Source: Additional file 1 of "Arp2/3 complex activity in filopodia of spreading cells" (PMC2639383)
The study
The authors plate mouse embryonic fibroblasts (MEFs) from suspension onto fibronectin-coated glass and study the actin-based protrusions of the cell edge and the Arp2/3 complex, an actin nucleator. They define filopodia as thin projections that grow from the cell edge and whose tips move relative to the cell body, and retraction fibres as thin projections left behind when a spread area withdraws, with static tips. Lamellipodia are protrusions of membrane driven by branched actin networks.

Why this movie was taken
It is the basic description of untreated MEFs after plating. It is a single-panel, greyscale transmitted-light (DIC) time-lapse at 37°C, with no fluorescent marker. The field was chosen at random; one cell is near the centre and part of another is at upper left. Lines on the glass are coverslip markings used to relocate cells. Frames are 10 s apart; the printed clock (h:min:s) runs from 0 to about 54 min. How long after plating the clock starts is not stated. Scale bar 20 µm.

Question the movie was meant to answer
How do the shape, area and edge of a fibroblast change over about the first hour on fibronectin, and what kinds of protrusion appear, when and where?

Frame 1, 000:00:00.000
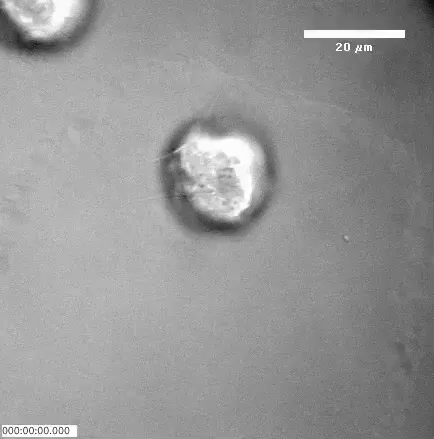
This fibroblast is still nearly a ball, at the start of converting from a suspended sphere into a flat, adherent cell. Its thick body, roughly 16 µm across, bends light so steeply that DIC shows it as a glaring mass with a dark surround, and the neighbour cut off by the field edge looks equally rounded.

In suspension, cortical actin and myosin tension keep a fibroblast round, with spare membrane stored in folds and blebs. On fibronectin, integrins bind the matrix and, in other studies of spreading, signal through Rac and Cdc42 to actin assembly. Arp2/3 nucleates branched networks that push out broad lamellipodia, whereas filopodia contain parallel actin bundles. Nascent adhesions let the edge grip while it advances. The movie asks which protrusions this untreated cell uses, in what order, and how its area grows.

At present the cell has no obvious broad, thin lamellipodium, but two fine, straight projections, and faintly a third, reach several micrometres beyond its body. They are sharp while the marking on the glass is blurred, so they probably stand in the medium above the substrate. They may be early filopodia, though one frame cannot show whether their tips move, and projections on the glass itself would be out of focus here. The cell's granular surface could reflect membrane folds or small blebs, or cytoplasmic organelles.

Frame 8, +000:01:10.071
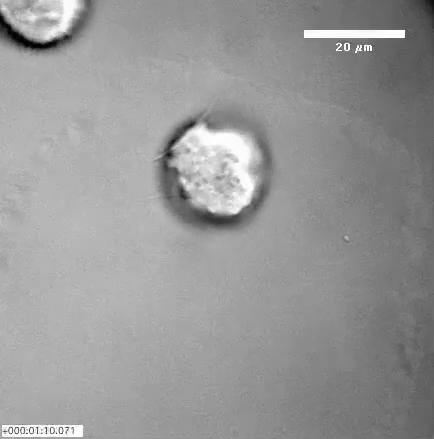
The cell stays round, with no spreading that can be told apart from a change in focus. By about 50 s its margin runs fairly straight and taut between the bases of two fine projections, about 2 µm farther out than before, while the opposite side stays rounded. But the dark surround narrows on all sides and the neighbour's outline sharpens, so the focal plane is moving through the thick body and much of this apparent advance may be a lower slice of the same cell.

The projection at the upper corner of this margin, faint at the start, becomes clearer, probably for the same reason. The other two keep nearly the same tip positions for the whole minute. Still tips could mean stiff filopodia, or retraction fibres left before recording; no withdrawal formed any here. The glass itself is still blurred, so the frames cannot show that these tips grip fibronectin, nor that this side of the cell has adhered first.

The straight edge between projections does fit a cortex under tension between stiff supports, with actin assembly or myosin pull as possible causes that DIC cannot separate. No broad lamellipodium is visible yet.

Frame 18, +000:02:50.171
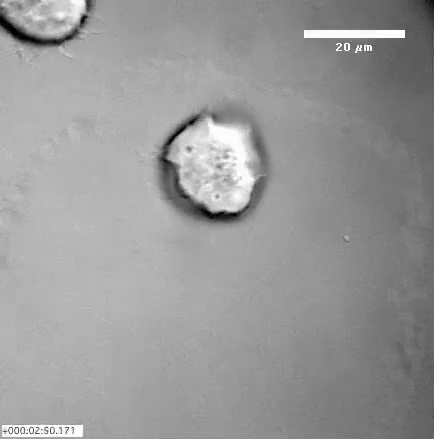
The cell is still a rounded body with a few fine projections, and nothing shows it spreading as a sheet. The lower projection holds straight until about 2 min, then its tip swings through a small angle of about 1 µm, it fades, and by 2:50 it is nearly lost. The swing fits a filopodium whose tip is free in the medium. Its disappearance could be retraction, or simply that it left the plane in focus, which is still sinking through the cell.

The margin between the other two projections smooths into a continuous arc between two pointed corners, while the projections beyond those corners become short and faint. Actin assembly, or tension in the cortex between the corners, could produce that shape, and the changing focal plane could account for the small outward shift. A short spike has also become visible on the opposite side.

The neighbour now bears several fine projections, although sharper focus on its lower edge may reveal some of them. Neither cell shows a broad lamellipodium.

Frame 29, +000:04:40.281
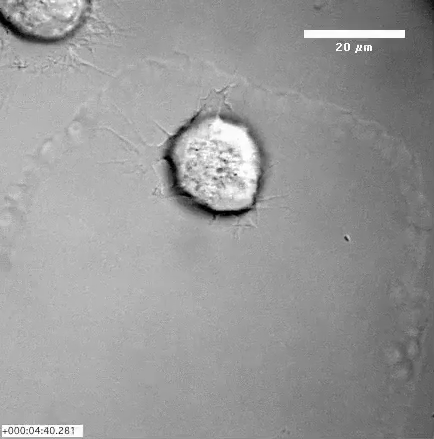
The cell is holding the glass through a radial fringe of fine projections while its body stays round and barely wider, so spreading is still in an exploratory phase. The projections appear all around it at 4:00, but the marking on the coverslip sharpens at the same moment, so refocusing onto the glass revealed them rather than a burst of growth. The contact zone was out of focus until now, so when this fringe formed cannot be told.

Since 4:00, with focus steady, the forked projection at the cell's top has kinked and its tip has swung sideways. That movement fits a filopodium, probably a flexible actin bundle with an unanchored end. Others, reaching up to about 14 µm from the body, look nearly static and may be adherent filopodia or older retraction fibres.

A faint web between the upper strands could be a small membrane veil, but no broad lamellipodium is visible. The neighbour carries a similar fringe.

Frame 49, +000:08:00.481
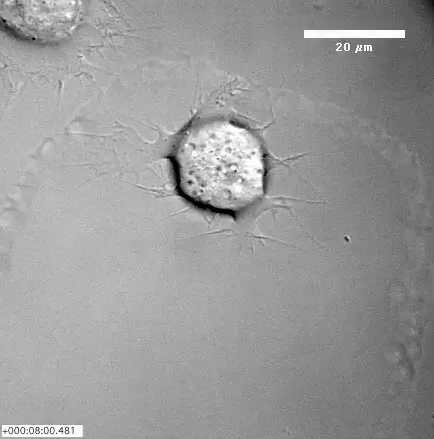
The fibroblast is now actively extending filopodia around most of its perimeter and starting to fill the gaps between their bases with thin membrane. On the side away from the neighbour, projections that were short and faint lengthen step by step; one tip advances roughly 8 µm, to about 13 µm from the body. Outward tip movement identifies these as filopodia rather than retraction fibres, probably driven by actin polymerising at their tips. The faintest outer strands, clear only in the last frame, were probably there somewhat earlier, because the movie's compression hides such fine detail between periodic refreshes.

The web at the cell's top persists and widens into a thin veil, and another sheet with concave edges appears between filopodia at the lower corner. Such edges suggest membrane held under tension between attached filopodia, perhaps with branched actin beginning to fill it. The thick body barely widens, so contact is expanding ahead of flattening: the outline grows from about 310 to 400 µm², nearly all of it veil. Round vesicle- or vacuole-like structures become clearer inside, through slight flattening or real enlargement. The neighbour's fringe also becomes more extensive.

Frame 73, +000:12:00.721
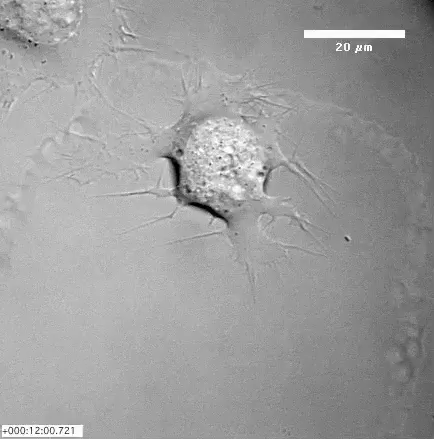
The cell has moved from probing to anchored spreading: filopodia lengthen and thin cytoplasm fills in behind them. From about 10 min, the filopodium at the lower corner extends roughly 10 µm, and the sheet at its base widens with it. Another on the side facing the neighbour also lengthens by several micrometres. The forked pair opposite turns toward the lower corner as it grows, so it was not fully anchored, although replacement of one branch by another could look similar.

Along the top and upper flank, veils join the filopodial bases, and the steep body edge gives way to a gentle slope. A vacuole-like structure now lies outside the central dome, suggesting that cytoplasm is flowing into the flattening margin. Branched actin could help fill these veils, but DIC cannot show it. The lower edge below the neighbour stays steep and concave between attachments, probably under cortical tension, so spreading is uneven.

With veil replacing bare filopodia, the outline grows by about half, to roughly 600 µm². Focus on the glass stays constant throughout, so this is real growth.

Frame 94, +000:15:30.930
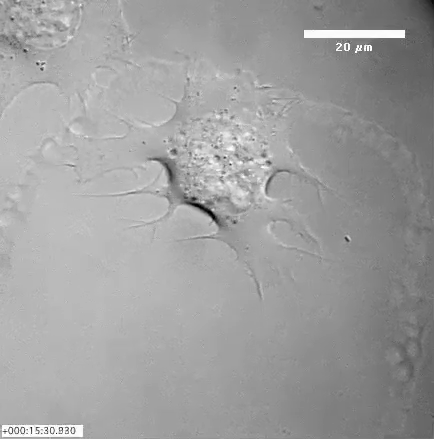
The cell is now flattening in earnest, and its outline grows faster than at any time so far, by more than half to roughly 950 µm². The central body, which had barely widened, broadens from about 16 to 20 µm and loses its sharp outline, especially from about 14 min. Cytoplasm is moving outward with the membrane. Dark granules enter the top veil and sit several micrometres beyond the body, and a few appear in the sheet facing the neighbour, showing that these veils are now thick enough to carry organelles. That sheet reaches out among the neighbour's projections and closes around an oval gap, so the two cells' margins now adjoin.

Many fine projections in the fan along the upper flank disappear as the sheet occupies their positions, probably because membrane advances between them and incorporates their bases. Some may have retracted or blurred slightly. Branched actin could drive this filling, while smooth concave arcs between remaining filopodia suggest tension between attachments. The lower-corner filopodium bends sideways as its base broadens.

The steep lower edge becomes shorter and fainter but persists, so flattening remains uneven, without a continuous lamellipodium around the cell.

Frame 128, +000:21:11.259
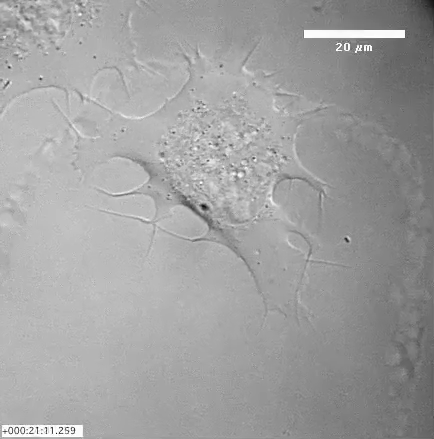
The fibroblast is turning its lower corner from a narrow filopodial base into a broad, thin sheet, the clearest lamellipodium-like protrusion so far. By about 16 min a faint veil already spans the space between the long filopodium and finer projections beside it; its front then advances about 4–5 µm, mostly before 19 min, until only the filopodial tips project from it. The gap on its outer side shrinks to a small loop as the sheet closes around it. Branched actin could drive this filling between anchored filopodia, but DIC cannot show the network, and other fibroblasts depleted of Arp2/3 still spread well, with many filopodia and concave edges (PMC7882613).

The granular body widens from about 20 to 25 µm, its granules disperse, and the steep lower edge fades to a gentler slope. The cell is therefore redistributing its thick centre into the adherent margin. Smooth concave arcs persist elsewhere, consistent with tension between attachments.

Spikes along the top edge lengthen from about 18 min and are prominent by 20 min, so filopodia coexist with spreading sheets. The neighbour flattens similarly, and the two margins lie close together.

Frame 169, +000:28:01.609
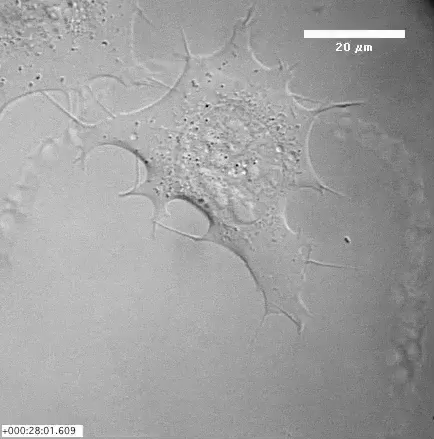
The cell keeps enlarging its adherent margin, but protrusion has shifted to the top and upper flank while the edge below the neighbour trims its projections. From about 22 to 25 min, a top spike becomes a cone, then a broader, irregular, ruffle-like protrusion reaching several micrometres farther out. It then narrows to a pointed corner between concave arcs. Probably branched actin drives each burst, and tension draws the edge taut between the sites that keep their grip.

On the flank away from the neighbour, membrane advances 2–3 µm, and the filopodium beside the pocket swings outward as its base broadens. At the upper flank corner, two diverging filopodia swing together from about 24 min and by 28 min lie as one thicker strand some 9 µm long, as if their sides had joined. The lower corner now gains little ground.

Below the neighbour, the longest thin projection has lost its outer part by about 22 min and others shorten, probably by detachment or retraction.

The granular body widens modestly to about 29 µm, and granules spread farther into the top sheet. The steep lower edge persists, so flattening is still incomplete there.

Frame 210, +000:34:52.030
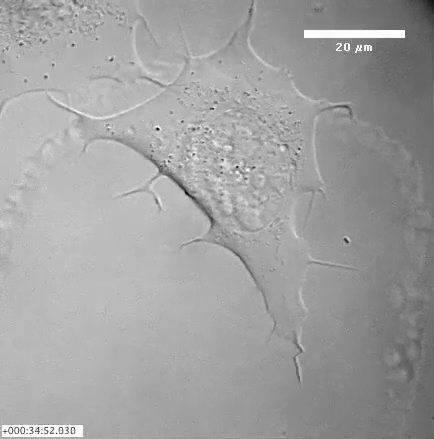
The fibroblast is now remodelling as much as spreading: it withdraws the edge below the neighbour while extending its lower corner. The thin strand bridging two corners of that edge parts near the stalk at about 31 min, and by 32 min a strand from its other corner points outward, probably its freed end. The sheet between the two concave arcs then narrows to a stalk, and by 34:52 the arcs have merged into a straighter, taut margin. A forked remnant stays outside. One tip has hardly moved, as expected of a retraction fibre, while the other has shifted and is less certain. Myosin-driven tension probably pulled the margin in after adhesions weakened.

At the lower corner, a filopodium-like tip advances steadily by about 10 µm, then kinks, while thin membrane fills a few micrometres beside its base. Flank filopodia still bend and straighten, but spikes near the top disappear into a smooth arc. On the opposite side, the neighbour's edge comes to meet this cell's margin, and by about 32 min the two outlines cross, so the cells touch or overlap there.

Centrally, a large oval, probably the nucleus, becomes clearer as granules gather around its rim, consistent with continued flattening.

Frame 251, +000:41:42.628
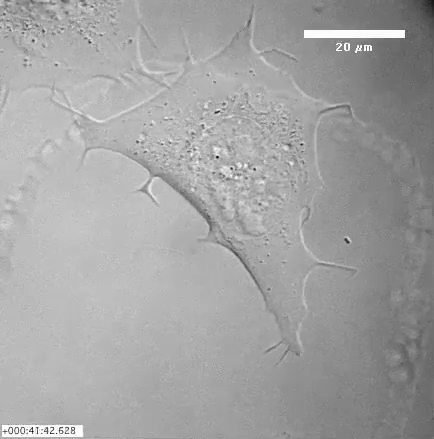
The fibroblast's withdrawal below the neighbour has stopped: that margin creeps outward by about 2 µm toward the forked remnant, and its steep edge softens into a gentler slope. Protrusion and cytoplasmic flattening now probably outweigh local tension. One remnant tip stays within about 1.5 µm of its position, still fitting a retraction fibre, while the other arm shortens by about 3 µm, probably after losing its grip.

Two long filopodia flip sideways within a minute of each other. The one at the lower corner folds at about 35 min and is almost gone by 37–38 min. At the top, the outer part of the spike swings over by 36 min; its base then slides down the margin, so by 41:42 it stands as a separate filopodium about 7 µm long. Fast swings like these fit unanchored tips. At the lower corner a finer filopodium extends by 38–39 min, then two short spikes remain. The sheet gains only about 3 µm there, so repeated probing produces little lasting advance.

Along the flank, thin membrane fills in around one filopodium and broadens another's base. The shaft of the second stays straight, but its end kinks by 40 min and hooks back by 41:42, so its grip is probably just short of the tip.

The granular cytoplasm spreads more evenly around the probable nucleus, consistent with continued flattening.

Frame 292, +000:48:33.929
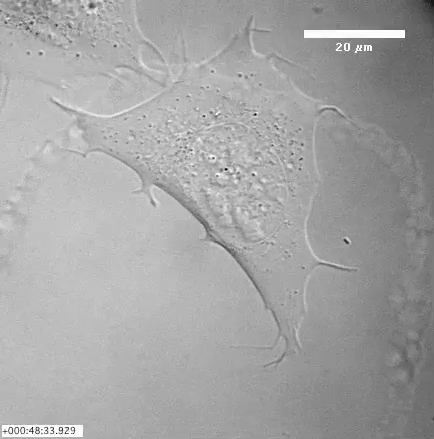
The fibroblast has largely settled into its triangular outline: filopodia still search from its corners, while the edge between them makes only small gains. The margin below the neighbour creeps out another 1–2 µm and shortens the forked remnant from its base. The longer arm's tip stays put, which strengthens its reading as a retraction fibre now being reabsorbed by advancing membrane.

At the lower corner, a short spike grows into a filopodium roughly 9 µm long, mostly by 44 min, yet the sheet behind it barely advances. On the opposite flank, the small membrane loop is gone by about 46 min and a smooth concave arc replaces it, probably because membrane fused the gap into the sheet or tension straightened it. The filopodium just below loses its hooked end by about 42:20 and then keeps its straight tip within about 1.5 µm, apart from small flicks, as one gripping near its tip would, whereas the one at the upper flank corner bends repeatedly.

Granules disperse farther into the top sheet, and the probable nucleus shows a more complete rim, consistent with continued flattening.

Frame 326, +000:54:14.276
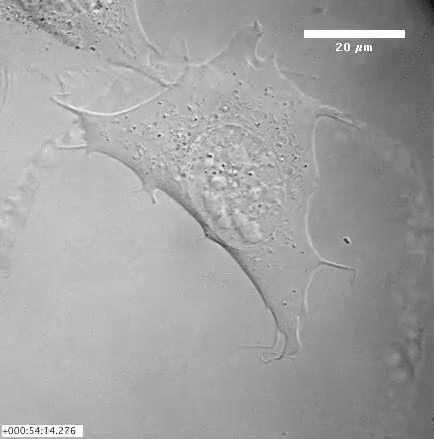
The fibroblast's overall area is close to steady, and remodelling is now concentrated at its corners. From about 51 min the pointed spike at the top broadens by a few micrometres into a blunt, curling protrusion, probably a small ruffle driven by branched actin. At the upper flank corner, thin membrane also fills in beside the filopodium.

The lower-corner filopodium kinks and extends several micrometres by about 52 min, then folds back into a loop by 54 min while the margin behind it hardly moves, suggesting that its tip never gained a lasting hold. On the flank, the straight shaft of the anchored filopodium keeps its length, but from about 50:40 a segment roughly 3 µm long appears at its end, turned sharply aside. The kink lies where its end bent around 40 min, so the shaft probably grips there while the tip grows on without a hold. Below the neighbour, the edge stays taut and the longer remnant's tip is nearly static, as a retraction fibre's would be.

The probable nucleus now has an almost complete outline, consistent with further thinning. Over the hour, filopodia came first and sheets filled between them, without a lamellipodium around the whole cell.

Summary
The fibroblast spreads by converting a tense, rounded body into a thin sheet held at discrete sites. In other cells, integrins gripping fibronectin signal to actin, which builds filopodia and branched networks while myosin maintains tension. DIC shows the resulting shapes, not these molecules.

The cell began nearly spherical. A fringe of fine projections came into focus at 4 min, and from 5 to 8 min some clearly grew outward as filopodia. From 8 to 16 min, membrane filled in between their bases, fastest from 12 to 16 min. The body flattened in earnest from about 14 min as granules entered the margin. The lower-corner sheet advanced about 10 µm between 12 and 20 min, followed by bursts at the top until 28 min. A strand below the neighbour parted at about 31 min, and the edge withdrew, leaving a fibre-like remnant that advancing membrane later shortened. By about 32 min the neighbour's margin met or overlapped this cell's. After 42 min the outline was largely settled, while filopodia and a probable ruffle kept remodelling the corners.

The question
The movie answers this partly. The cell changed from a ball about 15–18 µm across into a roughly triangular, concave-edged sheet spanning some 65–70 µm. Its hand-traced area, approximate where it adjoins the neighbour, rose from about 300 µm² at 4:40 to 400 at 8 min, 600 at 12, 1000 at 16, 1300 at 32 and 1400 at 54 min: nearly fivefold, with over half the gain before 16 min. Elsewhere, fibroblasts also spread quickly and then slowly, many of them through separate sheets with concave edges (PMC6310885). Filopodia dominated early (4:40–12:00), sheets then filled between them (8–28 min), and corner filopodia persisted to 54:14. Probable retraction fibres followed local withdrawal at about 31 min. No lamellipodium ringed the cell. Until 4 min the glass was out of focus, so the first projections' origin is uncertain; plating time is unknown, and one fully visible cell cannot establish what is typical.

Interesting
1. Membrane repeatedly filled the spaces between filopodia, especially at 8–20 min. A companion movie of the same study likewise shows a veil widening a filopodium's base while its tip advances. Filopodia may supply adhesions that template sheet advance. The order is clear, but causation is not, nor is Arp2/3's part: other fibroblasts depleted of it still spread, using many filopodia (PMC7882613). Imaging actin, Arp2/3 and paxillin, with and without acute Arp2/3 inhibition, would test it.

2. Long filopodia kinked and flipped at several corners: two within a minute at about 35 min, and the lower-corner one looped back at 52–54 min, with little lasting advance behind it. They may buckle when polymerisation or retrograde pull acts on a poorly anchored bundle, or through twist stored in the actin core, as shown in other cells (PMC8960877). I am confident of the bending, not its cause. Fast imaging of actin and adhesion markers, on different fibronectin densities, could separate these.

3. A concave arc facing the neighbour held almost the same position from 34:52 to 54:14 while other edges remodelled. At one end the neighbour's margin crosses it. Stable adhesions under tension, or inhibition by contact with that cell, could fix it. The persistence is fairly certain, but the explanation is a guess. Laser-cutting the arc would test tension, and comparing isolated with paired cells on patterned fibronectin would test the neighbour's role.

